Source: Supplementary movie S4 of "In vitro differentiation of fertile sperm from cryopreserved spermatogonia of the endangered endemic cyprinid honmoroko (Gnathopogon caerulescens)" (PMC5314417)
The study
The authors culture dissociated testicular cells of honmoroko (Gnathopogon caerulescens), a small endangered cyprinid fish of Lake Biwa, Japan, and examine germ cells and sperm in these cultures.

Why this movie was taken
It is part of the sperm motility tests. Testicular cells freshly isolated from a non-spawning (October) adult were kept in suspension culture and filmed at day 28. For this assay, the medium containing sperm was concentrated by centrifugation, 10 µl was placed in a glass chamber about 150 µm deep, and 100 µl of deionized water was added. Single panel, no fluorescent marker, transmitted light on an inverted microscope at ×100. The label reads "In vitro sperm". The printed clock, 00:00 to 01:05 (apparently min:s), gives elapsed time from the addition of water; it is unclear whether the first frames precede the water. A companion movie shows sperm squeezed from an adult. Scale bar 200 µm.

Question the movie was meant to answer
How do the sperm from culture behave after water is added, and how does this change over time?

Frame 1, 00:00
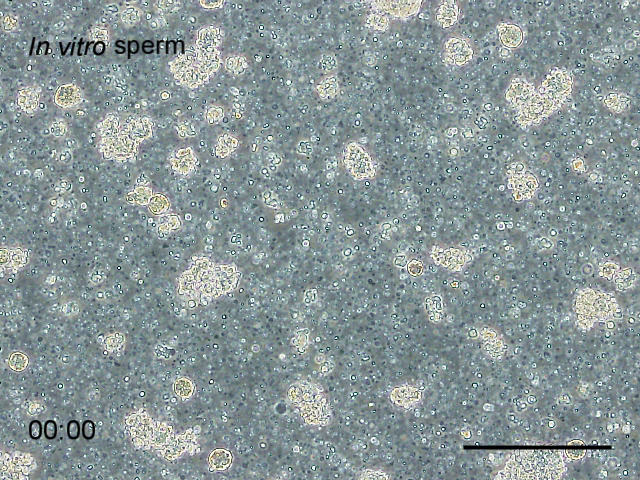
The fish testis makes sperm in cysts, where Sertoli cells enclose clones of germ cells that divide, pass through meiosis and release sperm together. Here that tissue has been dissociated and kept in suspension for 28 days, leaving a mixed population. Cells adhere in lobed aggregates roughly 40–90 µm across, probably germ and somatic cells together. Smooth-edged, granular spheres about 25–30 µm wide lie among them and could be compact cell clusters or large degenerating cells. Between these are many dots a few micrometres across, the right size for cyprinid sperm heads, though small cells and debris could look the same, and flagella are not resolved.

In other cyprinids, sperm stay quiescent at the osmolality of seminal fluid. Dilution in fresh water triggers ion fluxes, including K⁺ efflux and a rise in Ca²⁺, that switch on the dynein motors of the flagellum. Swimming then usually lasts only a minute or so, as ATP falls and osmotic swelling damages the cell. Adding water therefore tests whether cultured sperm have both a working axoneme and the osmotic trigger.

At the start, the small cells are dispersed among the aggregates, but one still frame cannot show whether any are swimming, nor whether water has already reached them.

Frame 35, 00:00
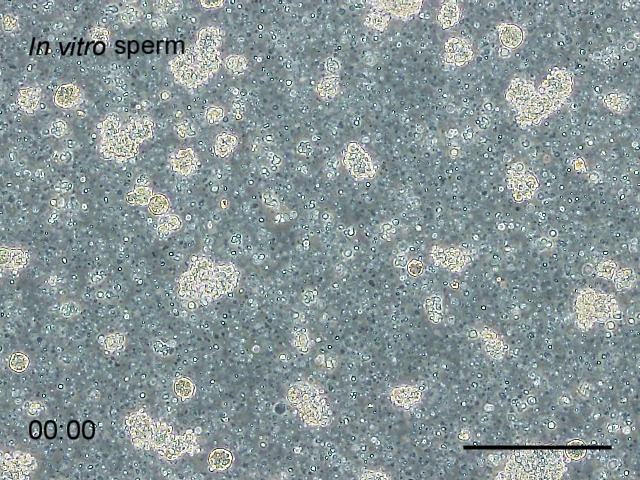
The culture is still quiet: the sperm and other cells sit in undiluted medium, with no sign that water has reached them. Aggregates hold their places, and the field of small bodies is almost static rather than rearranging. About 95% of them reappear within a few micrometres from one frame to the next, and about 80% still lie near their first positions at the end of this stretch, against roughly 30% expected by chance. Hardly any, about one or two in a thousand, wander more than 8 µm in what would be two seconds at the later frame rate.

The slow loss of exact matching suits Brownian jitter, settling and small changes of focus in cells a few micrometres across. Sperm beating against clumps or swimming between them should displace neighbours much farther, so any sperm present are probably quiescent here, as cyprinid sperm normally are at the osmolality of seminal fluid. Very slow beating without displacement would be invisible because flagella are not resolved.

The clock stays at 00:00 through all these frames, which is best read as a baseline before dilution. The aggregates show no swelling or lysis.

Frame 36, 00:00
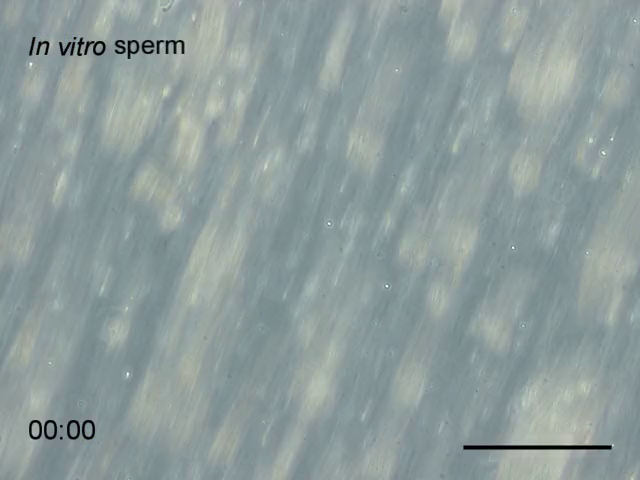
The water is probably reaching the cells now, starting the osmotic challenge. Aggregates and small cells alike are drawn into parallel streaks along one diagonal. This is passive bulk transport, because sperm swimming under their own power would head in many directions and could not carry whole aggregates. A few sharp dots stay unsmeared, perhaps cells or debris stuck to the glass; if they sit in the optics instead, a moved chamber could also explain the streaks.

The surge begins abruptly after a nearly motionless stretch, so the earlier frames most likely show the undiluted culture, and the response to water should be timed from here.

Adding 100 µl to 10 µl dilutes the medium about elevenfold once mixed. If the medium was near 300 mOsm/kg, the sperm would face roughly 30, well below the level that activates sperm in other cyprinids. Flagella may already be responding, but the flow hides any swimming.

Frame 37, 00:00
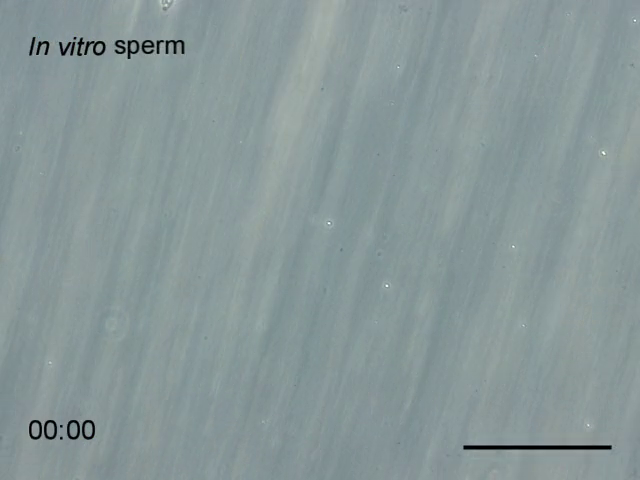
The incoming water now dominates the cells' movement and is probably still mixing with the medium. Aggregates that kept rough outlines a moment ago are drawn into faint parallel bands, some longer than 200 µm, so transport has sped up. If each exposure lasted a few hundredths of a second, this would be millimetres per second, well above the roughly 100–200 µm/s at which cyprinid sperm typically swim. The fading of the aggregates could reflect this smearing, dilution or washout from the field.

Several sharp dots hold their exact positions through the surge, while a few others beside them have gone. The lost ones may be cells or debris swept off the glass, which favours true flow over a moved chamber; the fixed ones could be firmly attached or lie in the optics.

Sperm entering the diluted fluid should be starting ion fluxes and osmotic water uptake, but neither swimming nor swelling can be judged until the current slows.

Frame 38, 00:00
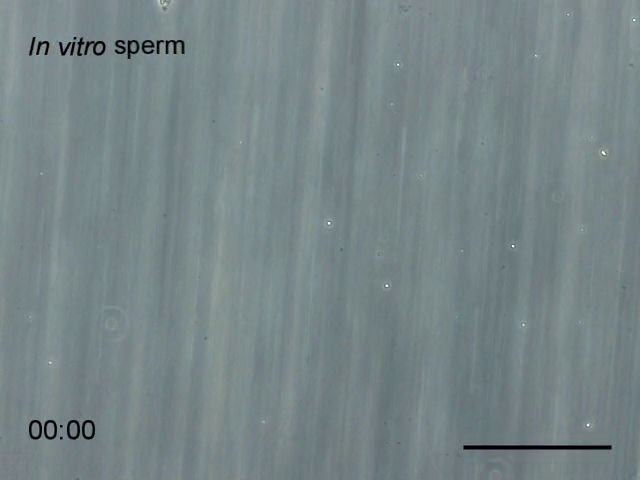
The added water is still sweeping the cells through the chamber, but the current has turned: the streaks now run about 15° away from their earlier diagonal. Every streak swings together, as expected when a flow changes course during mixing; independently swimming sperm would not realign this way. Finer, more separate streaks suggest that smaller bodies, perhaps single cells or small clumps, now carry much of the contrast, though better focus near the glass would look similar. Aggregate outlines are still lost, so transport remains fast.

Most sharp dots hold their places, and several faint ones have appeared or gained contrast. One dot shifts about 4 µm while its neighbours stay put, which hints at a loosely tethered cell and favours objects on the glass over dirt in the optics, at least for that one. Immobility in this current probably means adhesion and says nothing about flagellar competence.

Sperm activation may be under way, but neither beating nor swelling can be detected.

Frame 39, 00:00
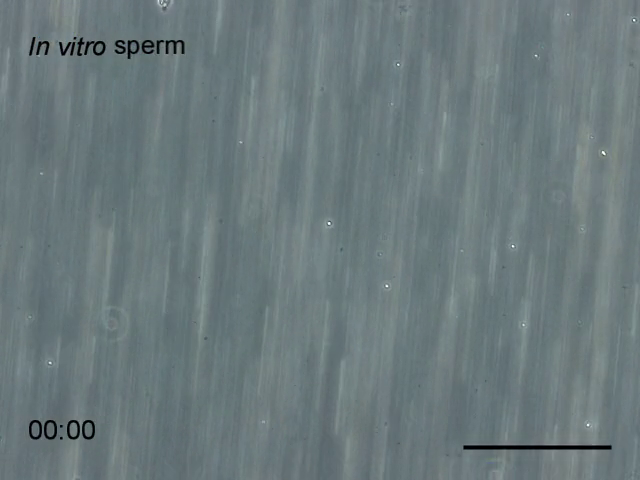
The water current is probably beginning to ease, though it still carries the cells far faster than sperm can swim. Streaks that ran into continuous bands now often have distinct ends, many about 100–170 µm apart, as expected if each cell travels less far during one exposure. At an assumed exposure of about 1/30 s, that is still roughly 3–5 mm/s, more than ten times typical cyprinid sperm speeds. Lower cell density could also make separate streaks easier to see.

The streaks stay parallel with almost the same heading, so transport remains passive. Most are only a few micrometres wide, supporting the earlier idea of single cells or small clumps; a few broader ones could be remnants of aggregates.

Most bright dots hold their positions, so their attachment, if they are cells, withstands this shear. A few faint ones fade or sharpen, probably through small focus changes or passing material. Activation by the dilute medium may be under way, but beating cannot yet be assessed.

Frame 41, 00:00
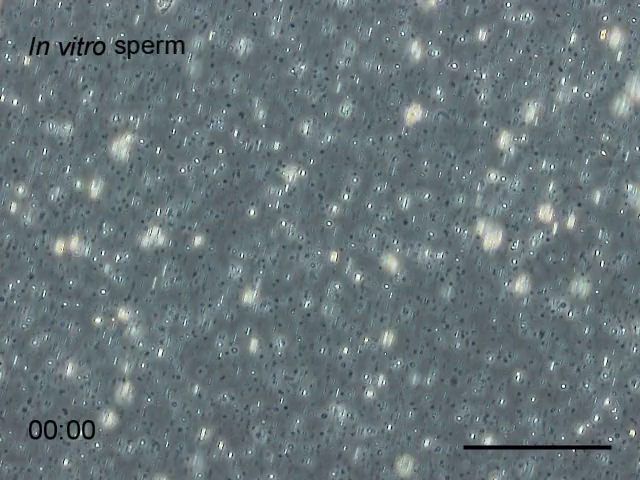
The current is dying away, and the cells are now probably in diluted medium, where any flagellar response should soon show. Streaks that ran for 100 µm or more first shortened to tens of micrometres and are now mostly about 8–15 µm. The drift of cells and clusters is now about 190–215 µm/s, already down to the upper range of cyprinid sperm swimming. The streaks remain parallel, so passive drift still dominates.

Abundant small dark bodies, probably including sperm heads, appear almost round while many brighter cells remain smeared. They may lie in slower fluid near the glass; focus and contrast could add to the difference. Independent swimming cannot be identified.

Cells are plentiful again, so the earlier loss of outlines was mainly smearing rather than washout. Most aggregates are now about 20–40 µm wide, smaller than the large lobed ones at the start; shear may have broken some up, or the flow brought in different ones. Many cells remain compact and refractile, with no obvious mass lysis.

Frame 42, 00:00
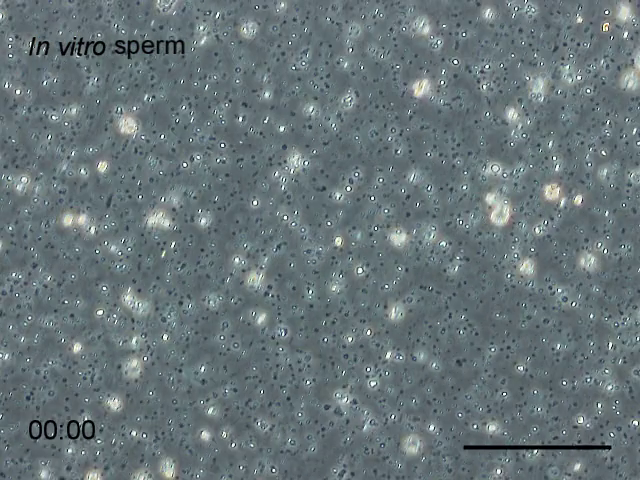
The current is now slow enough to follow cells between frames, and it still carries them passively. Recognisable aggregates keep their arrangement and all move the same way along the streak axis, but by different amounts, roughly 17–38 µm. Some small round cells move only about 5 µm, and a large cell at the edge of the field stays put, probably stuck. This graded drift supports the idea that cells near the glass sit in slower fluid.

Most streaks have shrunk to a few micrometres, so drift is now probably within or below the range of cyprinid sperm swimming. Swimmers should soon stand out by leaving the shared heading. None can be identified yet, because the abundant small dark bodies, probably including sperm heads, are too crowded to match one by one, so neither activation nor its absence is shown.

The tracked aggregates stay intact, with sharper outlines as blur falls, and show no clear swelling or lysis.

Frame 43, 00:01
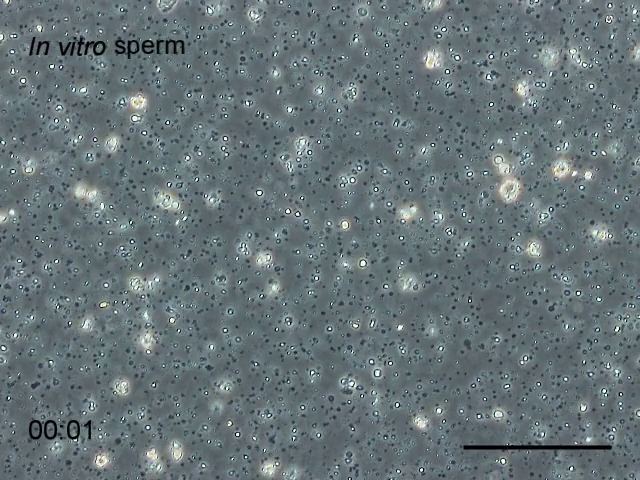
The first second is up, and the fluid still carries the cells passively while the mixing current fades. Aggregates across the field keep the same heading as before, travelling about 25–45 µm, while small round cells nearby advance only about 10–15 µm and the stuck cell at the field's edge stays put. One ring-like cell moved about 12 µm as a cluster behind it moved about 35 µm, closing the gap; they are probably sliding past each other in faster and slower layers, not adhering.

Streaks have almost gone, and the small dark bodies, probably including sperm heads, look mostly round. Their roundness says little about swimming, because the current has just carried them at about 200 µm/s and is now dropping sharply to about 50 µm/s. Cyprinid sperm usually activate within seconds of dilution, so a response hidden by the drift, a delayed one, incomplete mixing or immotile cells all remain possible.

The tracked aggregates show no clear swelling or lysis.

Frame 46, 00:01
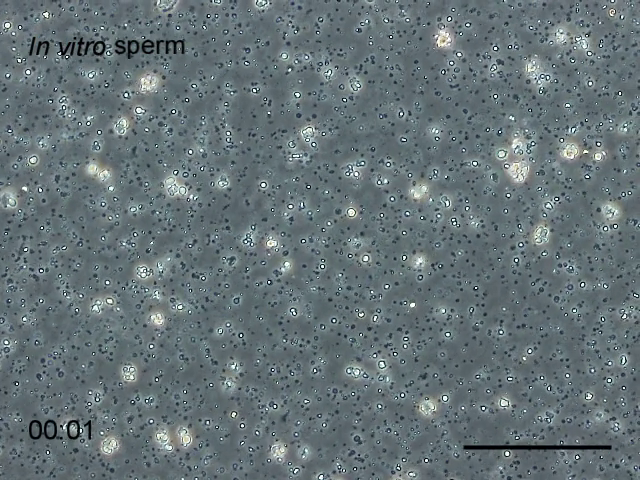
The mixing current is still dying, and the cells ride it passively. Most tracked aggregates travel about 20–35 µm along the same heading, with their speed roughly halving over the interval. Near the largest compact aggregate, a ring-like cell barely advances while a brighter pair sweeps past it, which again supports layered flow rather than adhesion or swimming. The aggregate itself changes outline from a smooth ring to a lobed mass, probably by tumbling or a focus shift rather than swelling.

With less blur, several compact bodies resolve into small groups of rounded cells. This favours cell clusters over single degenerating cells for at least some of the granular spheres. They could be clonal germ cells still joined after cyst breakdown, or cells that reaggregated in culture.

No body clearly breaks from the shared drift, leaving activation unresolved.

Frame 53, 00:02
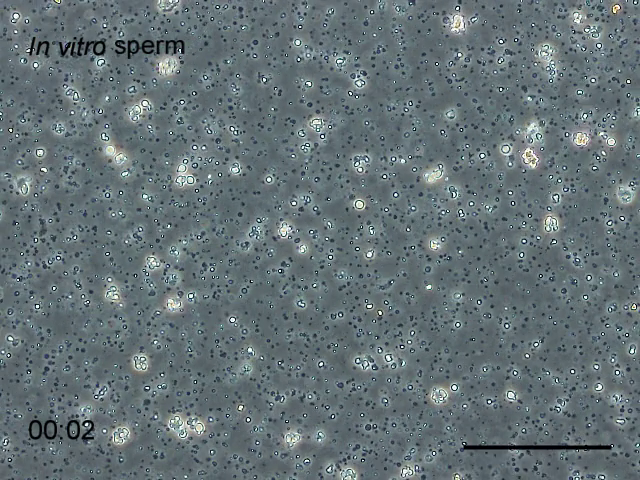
The cells are still drifting passively, and the sperm show no recognisable activation about two seconds into the clock. Most tracked aggregates travel about 20–35 µm in nearly even steps, so the current is now fading slowly rather than collapsing. Single round cells cover only about 11–16 µm on the same heading, in keeping with slower fluid near the glass.

Shear is turning the cell groups: in one cluster, a rounded cell swings around its partners until three or more bodies, each roughly 10–12 µm across, stand apart yet remain in contact. Their cohesion under shear suggests real adhesion or residual germ-cell bridges, though weak contact would survive this gentle flow. Elsewhere, a cluster catches up with a slower round cell and nearly touches it; whether they stick is unclear.

The small dark bodies, probably including sperm heads, show no obvious independent tracks, but crowding could hide a motile minority. The delay makes prompt, widespread activation less likely, without excluding slow mixing. No swelling or lysis is evident.

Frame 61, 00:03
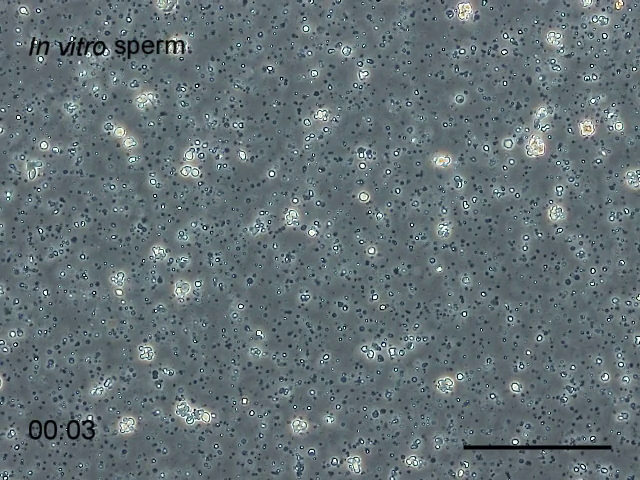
The sperm still show no recognisable swimming about three seconds into the clock, while the residual current keeps carrying the cells on the same heading. Most tracked aggregates travel about 15–20 µm and single round cells about 9–13 µm. A tiny round body moves about 20 µm in line with the drift, as far as many aggregates, so depth in the flow probably sets speed more than cell size.

A bright refractile pair covers nearly 30 µm and draws level with a slower round cell that had been ahead. They are probably passing at different depths, not adhering. In the three-cell cluster, the leading cell looks elongated and a gap opens behind it, so my suggestion of strong adhesion or germ-cell bridges now looks weaker there, although tilting out of plane could produce the same view.

Delayed activation or few competent sperm remain possible, since crowding could hide a motile minority. No swelling or lysis is evident.

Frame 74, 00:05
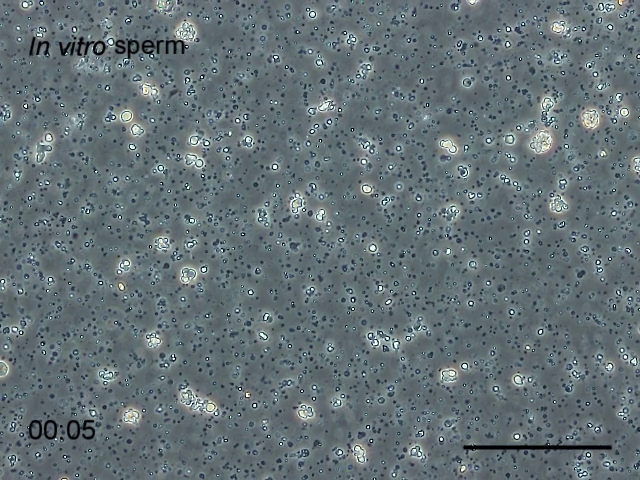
The residual current is still slowing and the sperm show no recognisable activation about five seconds into the clock. Most tracked aggregates drift about 10–20 µm over one to two seconds, some up to 25–30 µm, still in roughly the shared direction; a round cell near mid-field moves only about 4 µm. This drift is now well below typical cyprinid swimming speeds, so a fast swimmer should cover 100 µm or more in the interval. The small dark bodies, probably including sperm heads, show no clear track of this kind, though crowding could hide a minority.

In the three-cell group, the leading cell looks rounder again and keeps its distance from the other two. That favours tilting over separation, so my last note weakened the case for adhesion too much.

In the refractile pair, the front cell gradually becomes a broader, clearer ring. Osmotic water entry could cause this, but a focus change is as likely, because most other cells show no obvious swelling or lysis.

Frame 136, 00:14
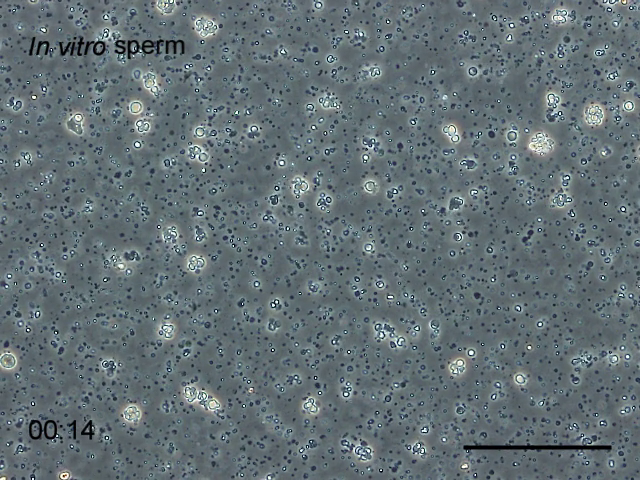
Once the mixing current stops, local motion driven from within the sample appears, and sperm are the likely motors. The shared drift falls from about 7 to 1 µm/s within roughly half a second near 00:06. Most small dark bodies then lie nearly still, but separate patches around clumps keep stirring, covering about a fifth of the field. About 8% of trackable small bodies stray more than 6 µm from the common drift in two seconds at first, and 12% by about 00:13, against 1% before the surge. A few pale specks also cross tens of micrometres past stationary neighbours, at about 50 µm/s.

In a layer about 150 µm deep, viscosity should end leftover swirls in far less than a second. Patchy motion lasting many seconds therefore suggests beating flagella on or inside the clumps, with a few free swimmers. Slow thermal or evaporation currents could add a weak background.

Some larger cells are probably taking up water: a refractile cell near mid-field broadens from about 15 to 20 µm into a clear-centred ring, and granular aggregates loosen into distinct lobes. Darkening of other groups could be rupture, tumbling or focus change, and many neighbours stay refractile.

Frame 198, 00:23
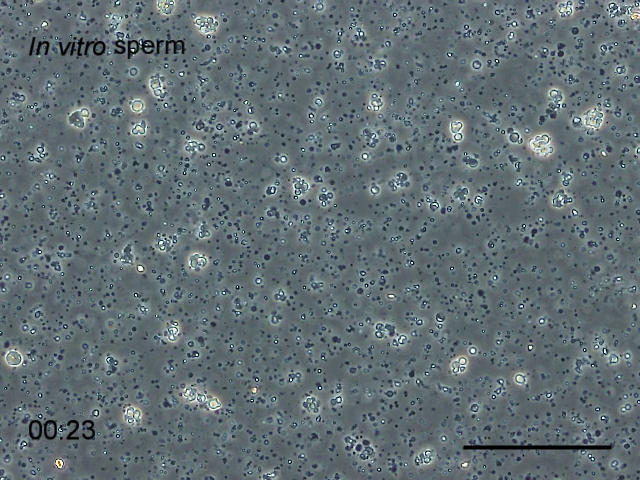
The local stirring is now at its strongest, and single small bodies swim through the stationary field. Several pale or bright specks cross it at about 50–110 µm/s on different headings; one, near 00:17, covers about 85 µm in a second past neighbours that stay put. These independent courses cannot be drift, which is only about 1 µm/s. They are probably activated sperm, though heads and tails are not resolved. Carp sperm reach about 150 µm/s at 15 s after activation (PMC8198300), so these are slower.

The swimmers are few among some 2,000 small dark bodies, most of which do not swim. Instead, about 12–13% of trackable bodies shift more than 6 µm in two seconds, mainly in patches around clumps, as if attached or entangled sperm were shaking them.

The ring-like cell near mid-field turns back and curves away at up to about 25–35 µm/s, blurring as it joins a hazy moving group. Depth change explains its lost outline better than lysis. Another ring travels about 65–80 µm to its old place. Two lower groups lose refractility, consistent with diluted cytoplasm, while the large aggregates persist.

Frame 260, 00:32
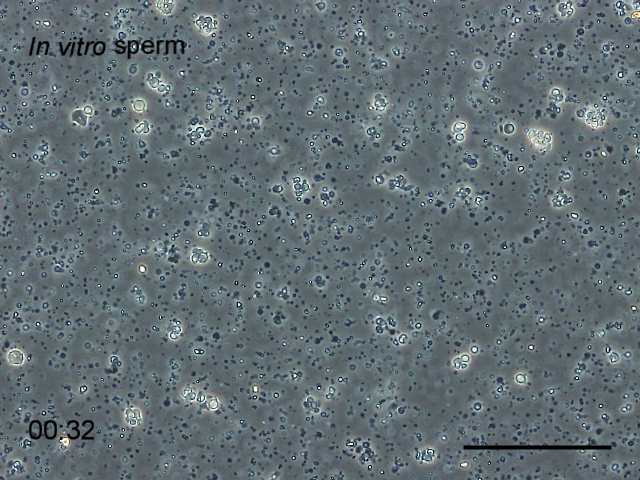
A small cell group is being driven in circles, the clearest sign yet that flagella are working in this culture. Left of a compact refractile aggregate, the group orbits a small body that stays nearly in place, at a radius of about 16 µm and always in the same sense. From 00:23 it completes a turn in roughly 2.5 s, about 40 µm/s, while cells a few body widths away barely move. By the end of the interval it has slowed to roughly half a turn in three or four seconds.

A passive eddy should carry those neighbours too, so the group is probably tethered and propelled by one or more attached sperm. Its slowing could mean that ATP is running down, that beating weakens as cells swell, or that the tether shortens. Elsewhere, groups swing and reorient in their own patches, while most large aggregates move 5 µm or less.

Such stirring is already shrinking: active patches fall from about a fifth to an eighth of the field, and the share of displaced small bodies from 13% to about 9%. Turning groups switch between refractile, dark and hazy, so darkening alone is weak evidence of rupture.

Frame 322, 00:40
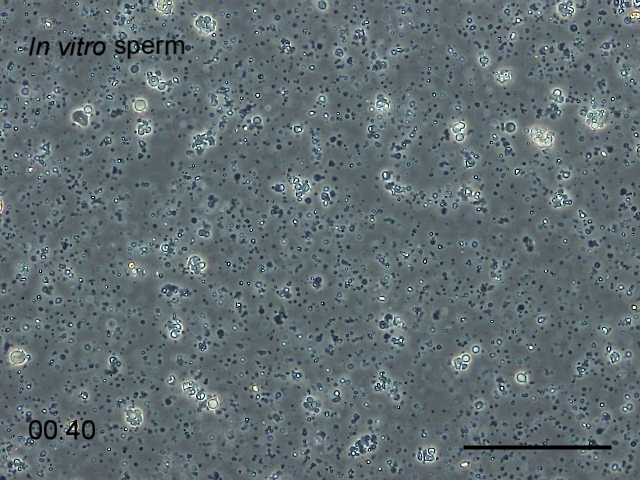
The stirring is weakening, as expected if the sperm driving it are running down, but it has not ended 40 seconds in. The share of small bodies straying more than 6 µm in two seconds falls from about 9% to 6%, and active patches shrink from about an eighth to a fourteenth of the field. A few specks still seem to move independently, at about 50 µm/s and perhaps faster, though they are faint and few. The circling group no longer makes its quick turns.

The dark group left of the compact aggregate slides past it, travelling about 60 µm at roughly 7–8 µm/s. It blurs as it goes, then returns as a sharp, flatter mass, so passage through focus explains its hazy phase better than lysis. The aggregate itself moves about 12 µm the same way while turning, and a refractile particle farther off drifts about 30 µm on another heading. Neighbouring groups moving differently point to local drivers, probably attached sperm, although weak currents could contribute.

Elsewhere, a hazy group sharpens into a refractile cluster, probably by changing depth, and the large aggregates persist without clear new rupture. In other cyprinids too, vigorous swimming often wanes by this time.

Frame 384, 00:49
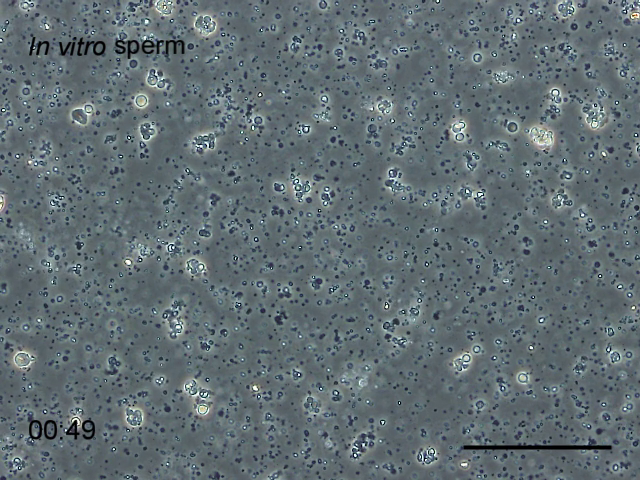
Motion in the culture continues to die down, with only scattered groups still turning 49 seconds in. The share of small bodies straying more than 6 µm in two seconds falls from about 6% to about 4–5%, and active patches cover about a sixteenth of the field. Free swimmers are now rare. The bulk fluid is almost still, so this decline belongs to the local drivers and fits sperm exhausting their ATP or being damaged by swelling.

The dark group that had passed the compact aggregate rotates upright, drifts about 25 µm and meets the next aggregate by about 00:46. They remain in apparent contact for the last few seconds, so they may have stuck, although overlap at different depths is possible. Farther down, a bright round cell swings about 15–20 µm around the end of its chain without detaching, suggesting a flexible adhesion.

A loose group moves about 40 µm along a curved path and turns hazy, and one refractile aggregate becomes a flat, speckled patch almost in place. Depth change readily explains the first; the second could also be osmotic breakdown. Most large aggregates persist and shift only a few micrometres.

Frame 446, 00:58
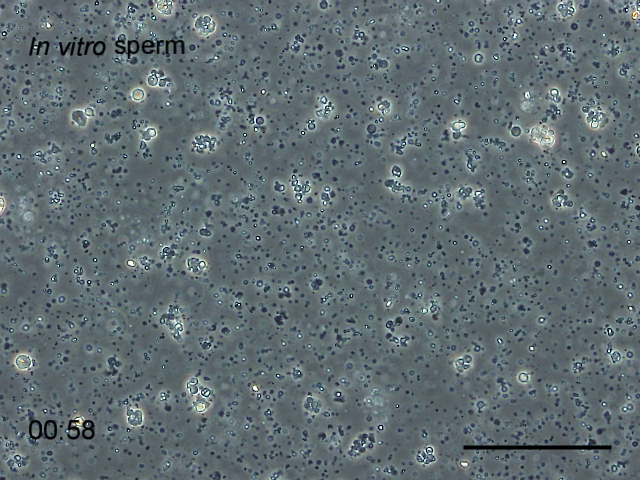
Osmotic damage claims a cell almost instantly, while sperm-driven stirring has nearly faded. In a refractile three-cell group, one cell that has stayed bright and round for many seconds turns flat and dark at about 00:55. The change takes roughly half a second and happens in place, without an initial change in size; the cell then becomes an irregular dark remnant by 00:58. Its two partners stay bright throughout. Such sudden loss of refractility fits membrane rupture and escape of cytoplasm far better than rolling or a focus shift.

Only 3–4% of small bodies now stray more than 6 µm in two seconds, about a quarter of the peak but still above the level before the surge. One small bright body still seems to travel at about 55 µm/s near 00:52, so a rare sperm may remain active.

The speckled patch drifts about 45 µm at roughly 5 µm/s. It turns hazy, and a round cell appears in its place beside the large refractile aggregate. If these are the same material, tumbling or depth change explains it better than osmotic breakdown. Most large aggregates persist, and the bright round cell stays on its chain, supporting adhesion.

